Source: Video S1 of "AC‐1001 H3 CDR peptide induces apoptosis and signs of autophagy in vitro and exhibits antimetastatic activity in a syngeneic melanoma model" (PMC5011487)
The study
The authors test a short synthetic peptide, AC-1001 H3 (ten amino acids, from a complementarity-determining region of a mouse monoclonal antibody), on melanoma cells in culture and in mice, and ask how it acts on the cells.

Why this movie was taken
To follow live B16F10-Nex2 mouse melanoma cells over many hours. Cells received 0.35 mM peptide or medium only (control) and at the same time 5 µM LysoTracker Red, a dye that labels acidic organelles (red), and were placed at once on a confocal microscope (63x oil objective). Images were taken every 5 min; the stated total is 22 h. The file's first frame is labelled "untreated" and its last "treated", so the two conditions appear to be shown one after the other; whether the clock restarts between them is not certain. The printed clock reads 0 h in the first frame and about 12 h 54 min in the last. Scale bar 20 µm.

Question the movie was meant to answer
Do the cells' appearance, behaviour or red signal over time differ between untreated and peptide-treated cultures, and if so, how?

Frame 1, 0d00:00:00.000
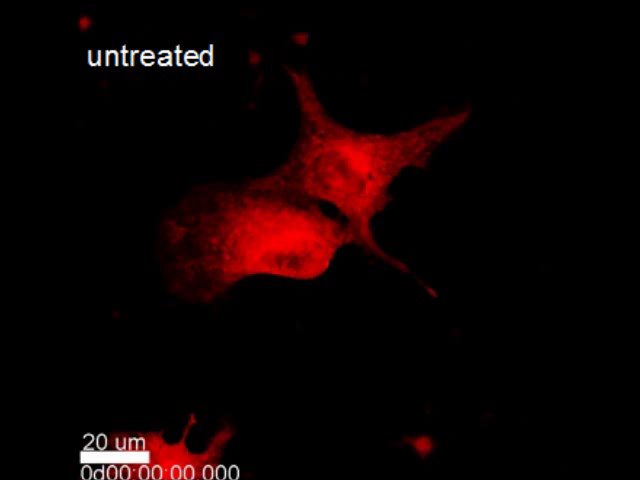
These are B16F10-Nex2 mouse melanoma cells, adherent and normally motile: actin pushes the leading edge outward, adhesions grip the substrate, and myosin pulls in the rear. Their lysosomes and late endosomes are kept acidic by the proton-pumping V-ATPase, and they degrade endocytosed and autophagic cargo. LysoTracker is a weak base that becomes protonated and trapped in such compartments, so its signal reports acidic volume and dye loading, not autophagy or death by themselves. The experiment asks whether the peptide changes this compartment, cell shape or behaviour; this untreated culture is the baseline.

At the start the cells are attached and well spread, with no rounding or blebbing. One cell anchors itself with several tapered arms. Its neighbour, touching it, is polarised: a broad, thin lamella spreads away from the contact while the nucleus sits toward the other end, a shape that suggests migration, though one frame cannot show it. A long, thin process runs out from where the two meet and could belong to either. A third cell extends short processes at the field edge.

LysoTracker fills the cytoplasm as a fine-grained haze, strongest around the dimmer nuclei, where the cell is thick and lysosomes typically cluster. Few distinct puncta stand out, probably because the dye was only just added, at a high dose that also stains non-acidic cytoplasm or membranes.

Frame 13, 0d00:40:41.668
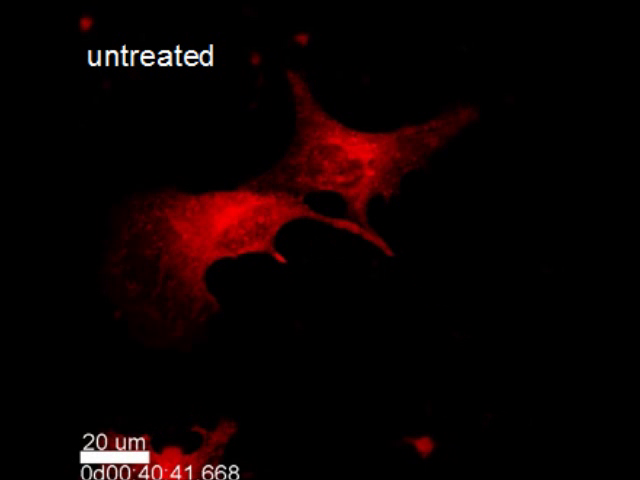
The polarisation of the lower cell now proves to be migration. Its broad lamella advances roughly 15 µm away from its neighbour in 40 min, and the nucleus follows by a similar distance. Actin assembly probably drives the front while myosin contraction pulls in the rear. By 13 min the smooth rear margin has become concave, held by a short spike and a long tail, as expected where adhesions release late while the margin between them retracts.

The long thin process at the contact is this migrating cell's tail: from 13 min its rear margin runs straight into it, and by 40 min the tip has been pulled in by about 17 µm. The upper cell stays anchored by its arms as the gap between the two widens, though they remain in contact.

Both cells show somewhat clearer LysoTracker puncta against a dimmer haze, probably dye collecting in acidic vesicles, although focus or bleaching could contribute. Untreated cells therefore remodel extensively without rounding or blebbing.

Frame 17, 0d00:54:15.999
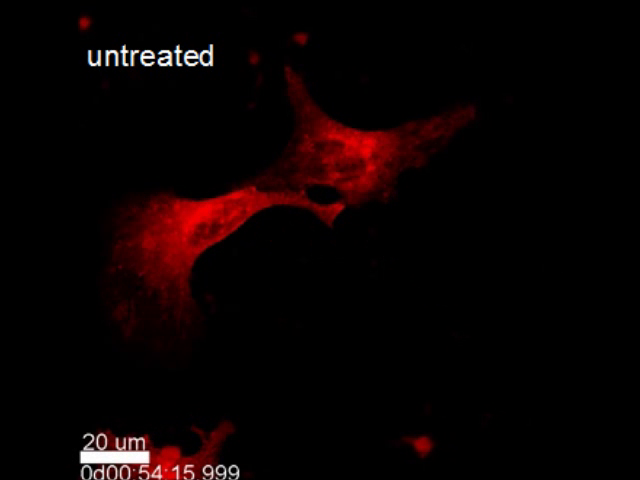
The migrating cell is now mainly bringing up its rear. In about 13 min the short spike disappears and the long tail's tip pulls in by roughly 20 µm, faster than before, so its last substrate adhesions have probably let go under myosin-driven tension. The two scalloped rear margins merge into one smooth arc, as expected of a contractile edge no longer pinned at the spike.

The nucleus moves forward about 10 µm while the front of the lamella barely advances, so protrusion and rear retraction are not in step here. The body narrows behind the lamella, and the shortened tail still contacts the upper cell, whose nearby arm has also shortened. That contact may be what now holds the rear. The upper cell otherwise keeps its anchoring arms.

LysoTracker stays concentrated beside the nuclei, which look darker, perhaps from cell thinning or focus. Puncta are no more distinct, so the earlier hint of dye collecting in vesicles is not strengthened.

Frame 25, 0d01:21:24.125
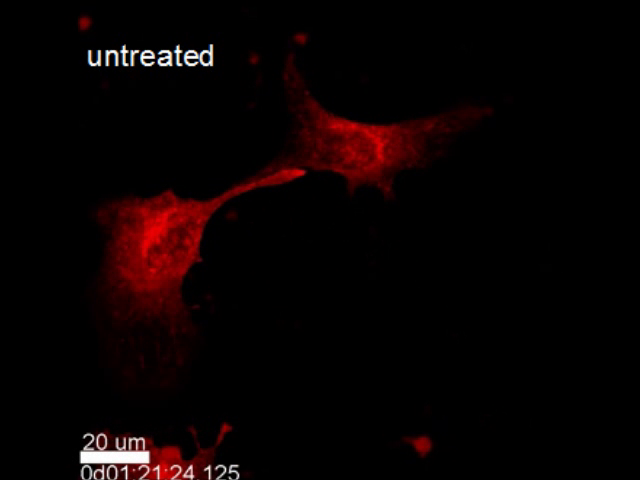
The migrating cell is now moving as a whole: its nucleus slips forward about 13 µm, out of the narrow rear neck into the broad lamella, and turns from elongated to rounder, as expected when the pinched body relaxes. The faint front also appears to advance by roughly 10 µm, so protrusion has resumed.

Behind the nucleus, the body is drawn into a thin tail. Its flared end first collapses and the gap beside the upper cell closes; the tip then slides back about 9 µm along that neighbour. The contact therefore slows retraction at most, rather than fixing the rear. The thickened tip probably holds cytoplasm gathered as the tail shortens.

The upper cell lengthens its two outer arms by several micrometres, while its lower margin pulls up between short spikes, probably remaining adhesions. The edge cell's processes also thin.

LysoTracker dims somewhat in the upper cell but stays perinuclear; flattening or bleaching could explain this, so it does not show lost acidity.

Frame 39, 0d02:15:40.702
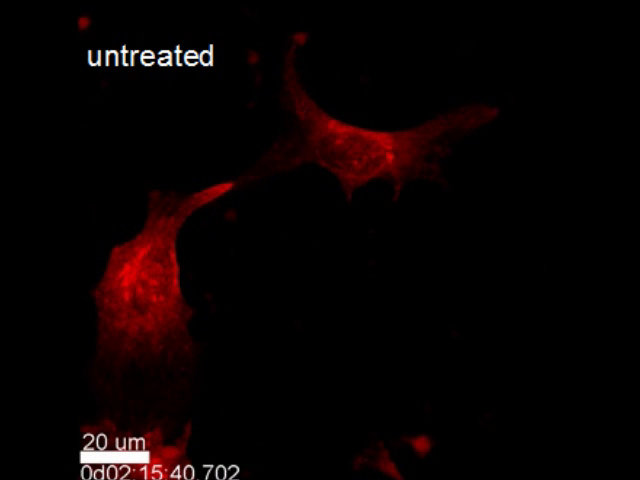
The migrating cell keeps translocating: its nucleus moves forward by roughly another 14 µm, and the faint lamella advances about 10 µm, now reaching or overlapping the cell at the field edge. Its rear remains adherent in several places. The broad rear margin narrows to a stubby projection beside the tail, probably as contraction pulls the cell inward between remaining adhesions. The tail shortens unevenly: its tip moves only a few micrometres per 13 min at first, then about 10 µm in the last 13 min, consistent with adhesive slippage.

The upper cell remains anchored, and its faint arm still bridges to the retreating tail. That arm probably lay beneath the tail before and is now exposed. It also spreads a thin, irregular edge beside its right arm. Another cell sends a process into the field.

A LysoTracker cluster travels beside the migrating cell's nucleus, as expected if lysosomes stay near the cell centre. Puncta look coarser around both nuclei by the end, compatible with acidic vesicles becoming better resolved, although focus or cell thickness could do the same.

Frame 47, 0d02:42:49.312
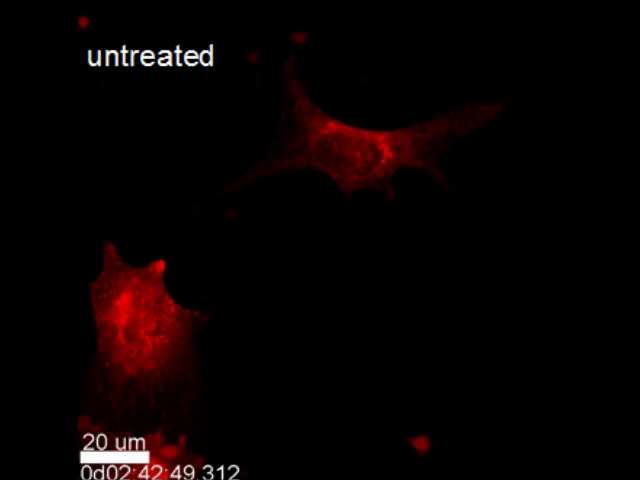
The migrating cell completes its rear release and breaks contact with the upper cell. The stubby rear projection collapses first, while the tail tip slips about 8 µm. In the next 13 min the tip pulls in by roughly 24 µm, about three times faster, leaving only a thick knob on the body. This slow-then-fast course suggests contractile tension built until the last adhesions, or the neighbour's grip, gave way. A spike at the opposite rear corner and another on the flank still pin the margin, which curves inward between them.

The upper cell's arm keeps reaching toward the vacated site, so it has its own substrate anchorage. Its thin, irregular edge has drawn back into an arc ending in a spike. The process that entered from the field edge has withdrawn.

LysoTracker-positive structures stay clustered beside the migrating nucleus, moving forward about 11 µm with it. Finer puncta now dot this cell's thinner cytoplasm, consistent with acidic vesicles being better resolved as it respreads, though focus may contribute.

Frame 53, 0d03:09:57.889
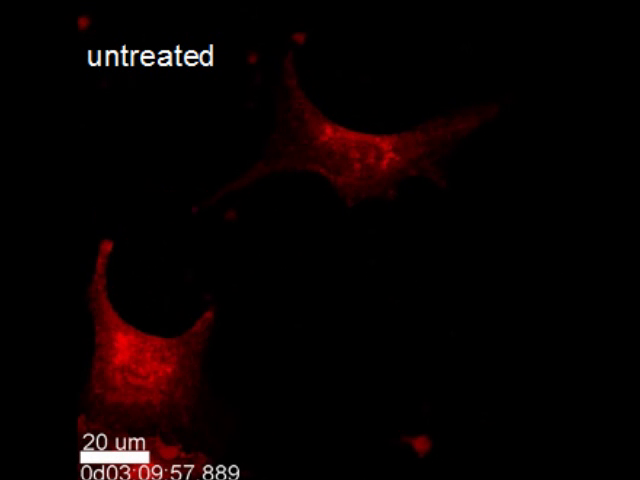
The migrating cell now turns two rear adhesions into new tails. The corner spike's tip stays within about 1 µm of its place and the flank spike shifts only a few micrometres, while the margin between them pulls in by up to 20 µm. The spike therefore lengthens mainly because the body moves away from a fixed tip. The old tail's knob is absorbed within 13 min, and by the end the margin is one smooth arc, as expected of a contractile edge, probably actomyosin, stretched between anchors. The rear release I called complete applied only to the old tail.

The LysoTracker-rich cluster advances about 11 µm, and the thick cytoplasm ahead of it nearly as far, so translocation continues. The fine puncta blur together again, perhaps from thickening or focus.

The upper cell's arm toward the vacated site becomes better defined, without clear tip advance, while cytoplasm partly fills the gaps between its lower spikes. Its perinuclear puncta look coarser, but neither cell rounds or blebs.

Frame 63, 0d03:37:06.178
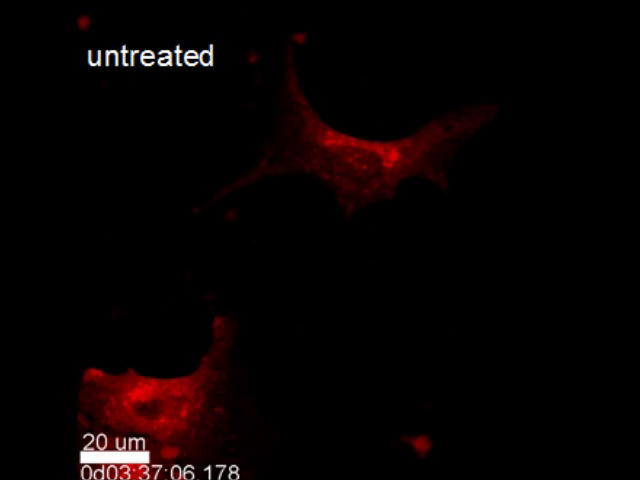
The migrating cell releases one of its two rear anchors and keeps the other. The corner tail, pinned until now, pulls in by about 18 µm in each 13 min step and ends as a knob on the body. Its adhesions have probably given way under the tension that built as the body moved off. The flank tail's tip, by contrast, shifts only about 3 µm and then holds, so this tail lengthens as the body recedes; it also thickens, and a thin sheet of cytoplasm spreads beside it. The margin between them retracts about 11 µm and keeps its arc, with a small new spike where an adhesion may linger.

The LysoTracker cluster advances about 11 µm with the body. The nucleus now stands out as a dark oval ringed by dye, as expected if the cell flattens after release, though focus could contribute.

The upper cell keeps its arms and extends a lower spike by about 3 µm. Its perinuclear puncta gather into a tighter cluster on one side of the nucleus, consistent with vesicle repositioning.

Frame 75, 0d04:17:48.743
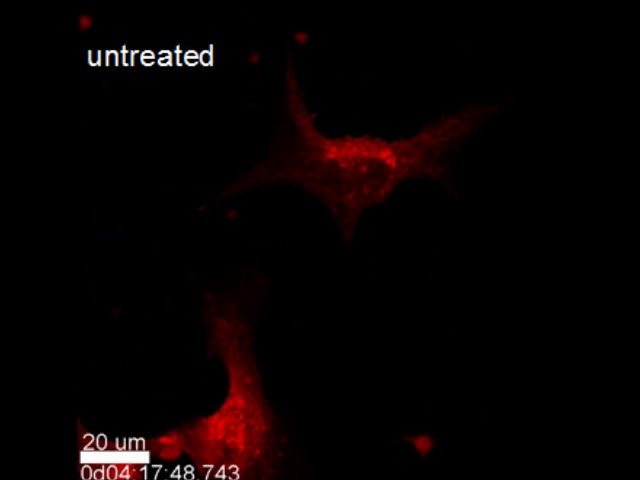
The migrating cell is turning, and the flank tail I described as a rear anchor is becoming a protrusive arm. Its tip holds still for about 27 min while the tail widens; a faint, thin sheet then spreads beside and beyond it, reaching roughly 12 µm past the old tip, probably by renewed actin assembly. The LysoTracker-rich body moves about 8 µm per 13 min toward the base of this arm, across its earlier course.

The opposite side is now the rear. The small spike stays pinned and sharpens as the margin recedes, then collapses by 4 h 04 min. A thick-ended tail on that side retracts about 16 µm in the next step, consistent with adhesions yielding to contraction. The old front lies at the field edge, so its fate is unclear.

The upper cell stays anchored but lengthens its lower spike by about 6 µm. Its smooth upper margin becomes finely ruffled, suggesting local protrusion, and its LysoTracker puncta now form a band along that side of the nucleus.

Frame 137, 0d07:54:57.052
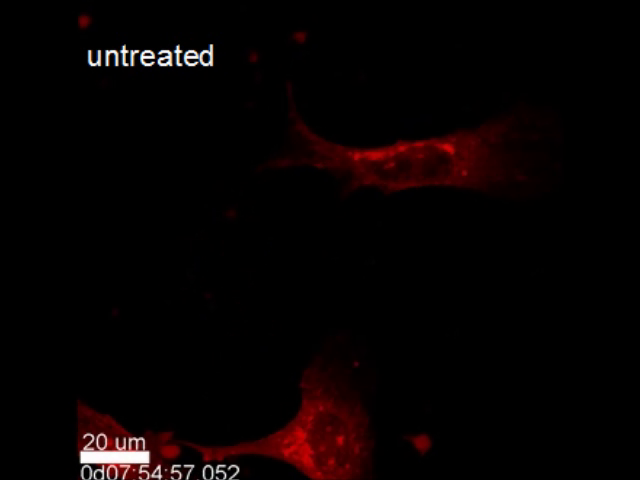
The migrating cell probes toward the upper cell, reaches it, then abandons that direction. Its faint arm extends roughly 15-20 µm in the first 70 min and appears to touch or overlap the upper cell by 5 h 25 min. The body does not follow as I suggested: it settles back toward the field edge. The arm's broad sheet collapses by 6 h 47 min to a single thread that still meets the upper cell at 7 h 01 min; within the next 13 min the thread is gone and only a spike is left, more than 35 µm away. Slow thinning and then abrupt recoil suggests tension built along the arm until the contact or its last adhesions gave way. The body then moves about 20 µm sideways, with a new lamella and a thin trailing tail.

The upper cell, long anchored, now polarises away from the contact. Its lower spike lengthens, then collapses by 6 h 33 min; its far side, which widens slowly after contact, spreads into a broad lamella, the near arm retracts, and the nucleus advances about 12 µm. This order resembles contact inhibition of locomotion, though spontaneous repolarisation is possible.

LysoTracker puncta coarsen around both nuclei, compatible with larger or clustered acidic vesicles. After almost 8 h these untreated cells remain motile, without rounding or blebbing.

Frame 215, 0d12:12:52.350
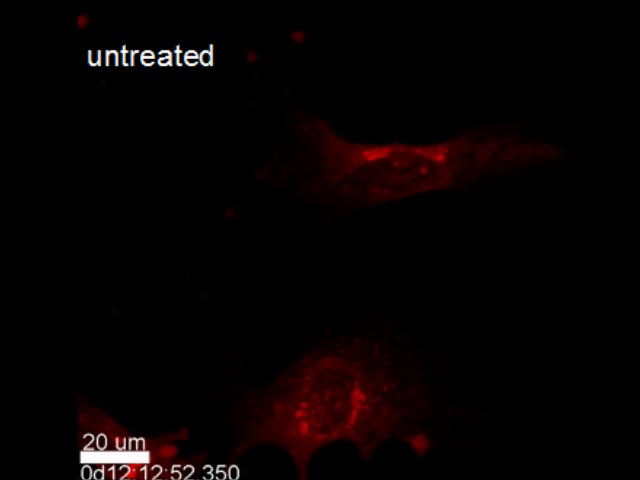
Both untreated cells switch front and rear while staying spread and motile. The migrating cell, which I said had abandoned the direction of its neighbour, returns to it. It loses its side tail, elongates with its nucleus, and by 9 h 16 min extends an arm about 70 µm long, whose flared tip touches or nearly touches the upper cell's trailing processes. The tip then shrinks and the arm thins to a strand while still reaching that cell until 9 h 43 min; in the next 13 min it recoils about 45 µm. This is again compatible with contact inhibition. In colliding neural crest cells, loss of matrix adhesions near the contact builds the tension that separates them (PMC5988567); something similar may happen here. The cell then spreads a broad lamella on the same side, leaving a scalloped rear pinned between adhesions, so the repulsion is only transient.

The upper cell first advances about 20 µm away from its neighbour, then stalls near the field edge. A thin sheet spreads over its former rear, and the nucleus moves back about as far by 12 h 13 min, while the old front tapers into a tail.

LysoTracker puncta form a compact band along one side of its nucleus and a loose ring around the other's, probably reflecting vesicle repositioning. After 12 h neither cell rounds or blebs.

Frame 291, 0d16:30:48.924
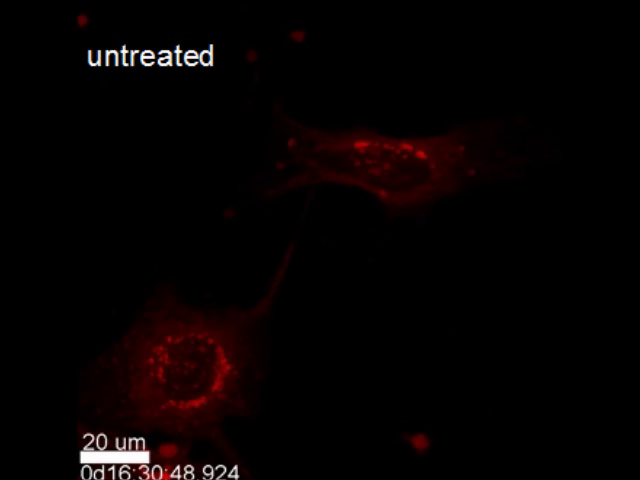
The migrating cell repolarises sideways, then contacts its neighbour and withdraws again. It spreads a faint new lamella to one side, while its front toward the upper cell collapses to a thin strand, about 30 µm long by 13 h 34 min, that reaches or nearly reaches that cell. By 14 h 15 min the strand is gone, the scalloped rear has released to leave one stub, and the nucleus has moved about 26 µm, probably because the old adhesions yielded to contraction.

The cell next elongates, and between 14 h 56 min and 15 h 36 min its broad lamella meets the upper cell's lower process while a second, curved arm runs beneath that cell. The lamella then withdraws and the arm thins to threads, leaving one fine strand, as the body rounds into a broadly spread shape. Repeated withdrawal strengthens the case for contact inhibition.

The upper cell stays nearly in place; its former rear sheet splits into two arms, and its opposite tail spreads into a faint, ragged fan, so it keeps protruding at both ends.

LysoTracker puncta ring the migrating nucleus; the upper cell's band breaks into discrete, coarser puncta, some peripheral, suggesting vesicle dispersal or enlargement. The untreated clock now exceeds the final 12 h 54 min, so the treated series must restart it.

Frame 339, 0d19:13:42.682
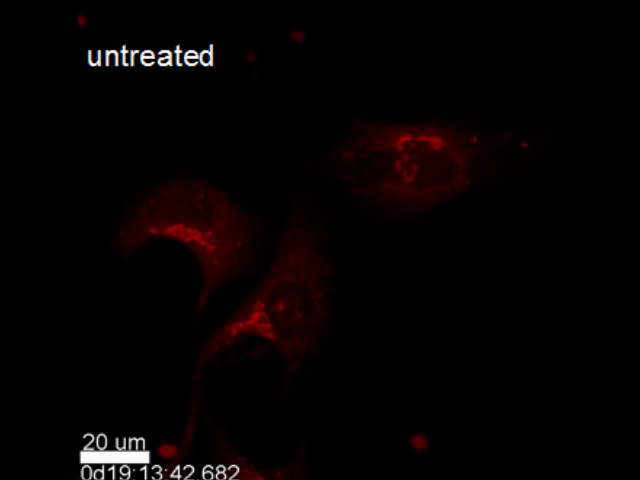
The lower cell divides, showing that this untreated culture can proliferate. Up to 16 h 58 min its LysoTracker puncta ring a clear nucleus. At 17 h 11 min the cell has contracted, the nuclear outline is gone and the puncta sit in a cluster where the nucleus was, as expected once the envelope breaks down. By 17 h 25 min it is a rounded body with one side process, its LysoTracker mostly diffuse, leaving thin strands where it had adhered, probably retraction fibres. At 17 h 39 min two rounded bodies lie side by side, each about half the mother's area, so anaphase and most of cytokinesis fit within about 14 min. By 17 h 52 min both are flattening and their puncta have reappeared, so both inherit acidic vesicles.

The daughters respread and migrate roughly 35-50 µm in 80 min, with puncta clustered beside or behind their nuclei and concave, probably contractile rears. The upper cell shortens its arms on that side while the mother is rounding, before the daughters approach, so contact with them is not the cause; its nucleus later shifts about 10 µm away.

The final lamellar withdrawal that I took to support contact inhibition may partly reflect preparation for mitosis. Rounding alone therefore cannot indicate peptide toxicity.

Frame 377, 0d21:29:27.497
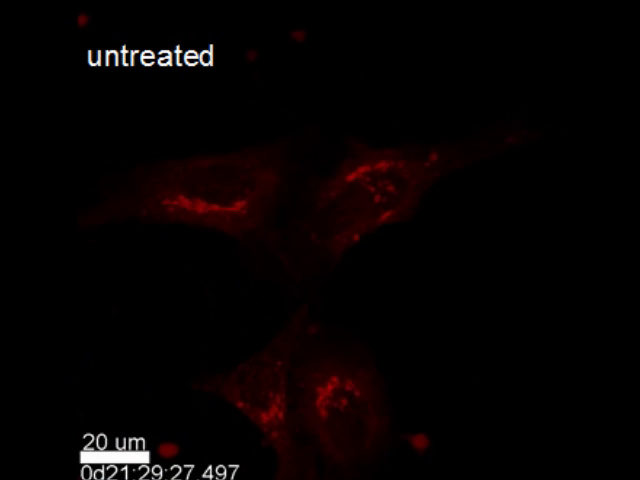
The untreated cells keep repolarising through new contacts. The right daughter reverses: its front narrows to a strand near the upper cell by 20 h 08 min, the long tail on its other side is lost, and its nucleus then retreats, about 35 µm in all. Its LysoTracker cluster, once beside the concave rear, ends on the side facing the lost front. The cluster therefore again trails the nucleus, probably as the nucleus and vesicles reposition around the new polarity axis.

The left daughter flattens its concave rear and elongates. The upper cell holds until about 20 h 50 min, then shifts some 12 µm toward this daughter and draws out a tail behind. Their thin margins meet or overlap without visible withdrawal, so contact does not always repel these cells.

A cell entering from the field edge extends a thin process that has pulled back by roughly 20 µm at the end.

After 21 h, discrete acidic puncta persist in spread, motile cells without blebbing, so puncta alone cannot indicate a peptide effect.

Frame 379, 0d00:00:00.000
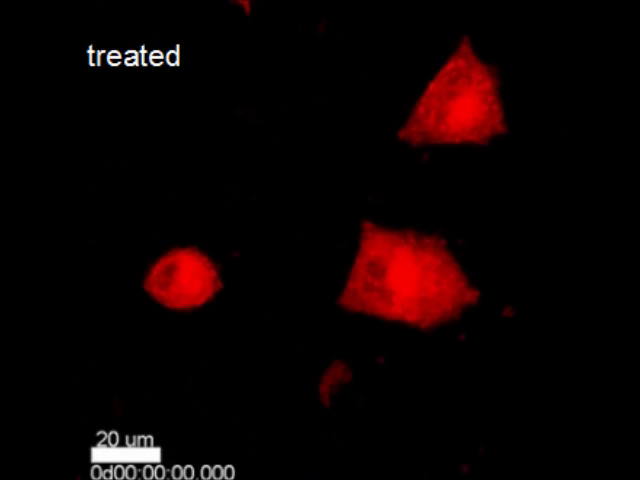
The clock restarts with a different culture, now given peptide, so these differences are not changes in the cells followed so far. The fair reference is the untreated culture at 0 h, not at 21 h.

These treated cells are still attached but compact. Two are angular, about 30-40 µm across, with straight or slightly concave margins between corners that probably mark adhesions under tension. The third is nearly round, about 20 µm wide, with two short points. None has the long arms or broad, thin lamella of the untreated start. Early peptide-induced contraction is possible, but so is incomplete spreading or variation between cultures. The largest cell has a knobbly margin; ruffles, retraction or small blebs could all produce this.

LysoTracker fills the cytoplasm strongly, with a dense mass beside each dimmer area, probably the nucleus, and few resolvable puncta. Lysosomes may cluster there, but thicker cells, dye loading or detector settings could also raise the signal, so it does not yet show greater acidity.

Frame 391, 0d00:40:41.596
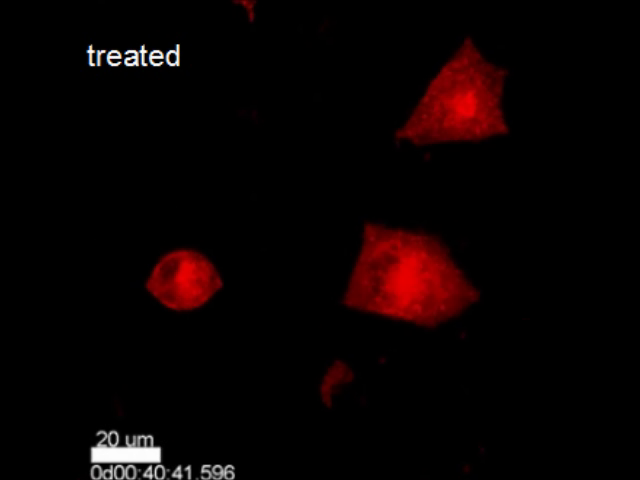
The treated cells hold their places and shapes, so 40 min of peptide brings neither progressive rounding nor collapse. The two angular cells keep their corners within about 1-2 µm, probably because stable adhesions balance contractile tension. The uppermost cell sharpens a corner on one flank, and its base draws in by about 1 µm to a slight curve between anchors. The small round cell stays pinned at its two points. The largest cell's knobbly margin smooths, which argues against sustained blebbing and fits transient ruffles.

No treated cell migrates, whereas one untreated cell advanced about 15 µm in this time. Its neighbour stayed anchored, however, so reduced motility is not yet shown.

LysoTracker haze dims in all three cells and fine puncta emerge, while the dense mass beside the nucleus remains. The untreated cells changed similarly, so dye redistribution into acidic vesicles or bleaching is likelier than a peptide effect. A round, dye-free spot in the largest cell's dim area sharpens at 13 min, then blurs; a vacuole or focus could explain it.

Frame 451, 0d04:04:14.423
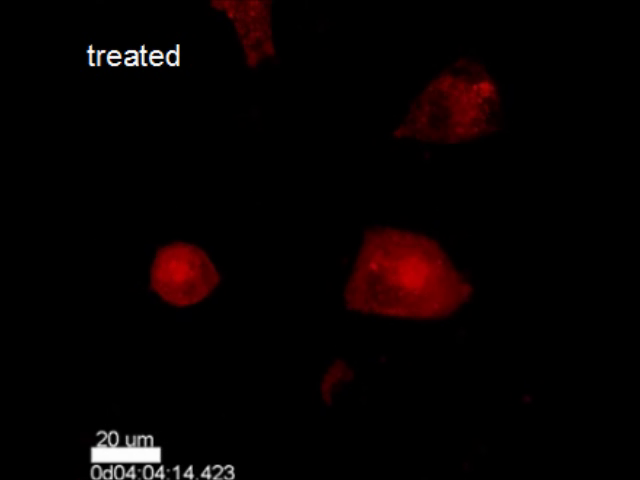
The uppermost treated cell begins to fail at the end of this interval. Until then the treated cells only lose corners and become blunter without detaching, which suggests some adhesions are yielding. The small cell gives up one point by 1 h 48 min and the other by 2 h 29 min, becoming round, but has a short point again at the end, so rounding is partly reversible. The uppermost cell first widens its base by about 4 µm, then after 2 h 43 min its apex blunts and sinks some 5 µm and its base draws back. The largest cell's corners soften, so the stable anchoring I inferred earlier was temporary.

LysoTracker in the uppermost cell coarsens into patches from about 2 h 56 min. Between 3 h 51 min and 4 h 04 min it loses about 40% of its signal, including the central mass, while its outline hardly changes and the other cells stay steady. Bleaching cannot do this in one cell; leakage through its plasma membrane or failing lysosomal acidity could. The brightest remnant lies on one flank.

None of these three cells translocates, but a cell entering from the field edge advances about 13 µm, so peptide does not stop all movement. The other two keep their central masses.

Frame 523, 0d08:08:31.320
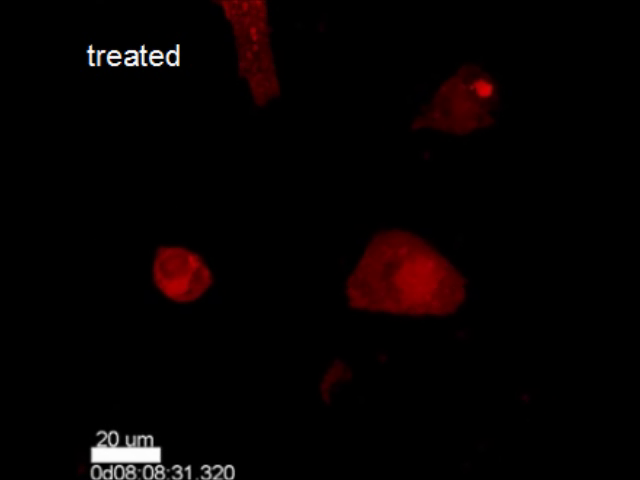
The uppermost treated cell, having lost much of its dye, now collapses and almost certainly dies. At 4 h 18 min and 4 h 31 min a faint, dye-poor lobe bulges from one flank, probably a bleb. By 4 h 45 min the lobe is gone and the cell has shrunk from about 30 to 25 µm across, its area falling by a fifth in that one step. Meanwhile LysoTracker concentrates into one mass on the flank, brighter than any earlier patch, leaving the rest dim and smooth. For the next 3.4 h its outline barely changes, as expected of a cell no longer powering protrusion or vesicle traffic. The mass could be clumped acidic vesicles or dye bound to condensed material.

The largest cell stays attached and gains about a quarter in signal between 5 h 39 min and 6 h 06 min, with no rise in its neighbours: more acidic volume, or a thicker cell with more in focus. It loses its upper corner between 6 h 47 min and 7 h 28 min, and its signal starts to fall at 8 h 08 min.

The small cell shrinks gradually from about 20 to 17 µm, and a rounded, rimmed compartment appears inside it, either nucleus or vacuole. The edge cell keeps discrete puncta and advances about 11 µm by 6 h 47 min, then stalls, so responses differ between cells.

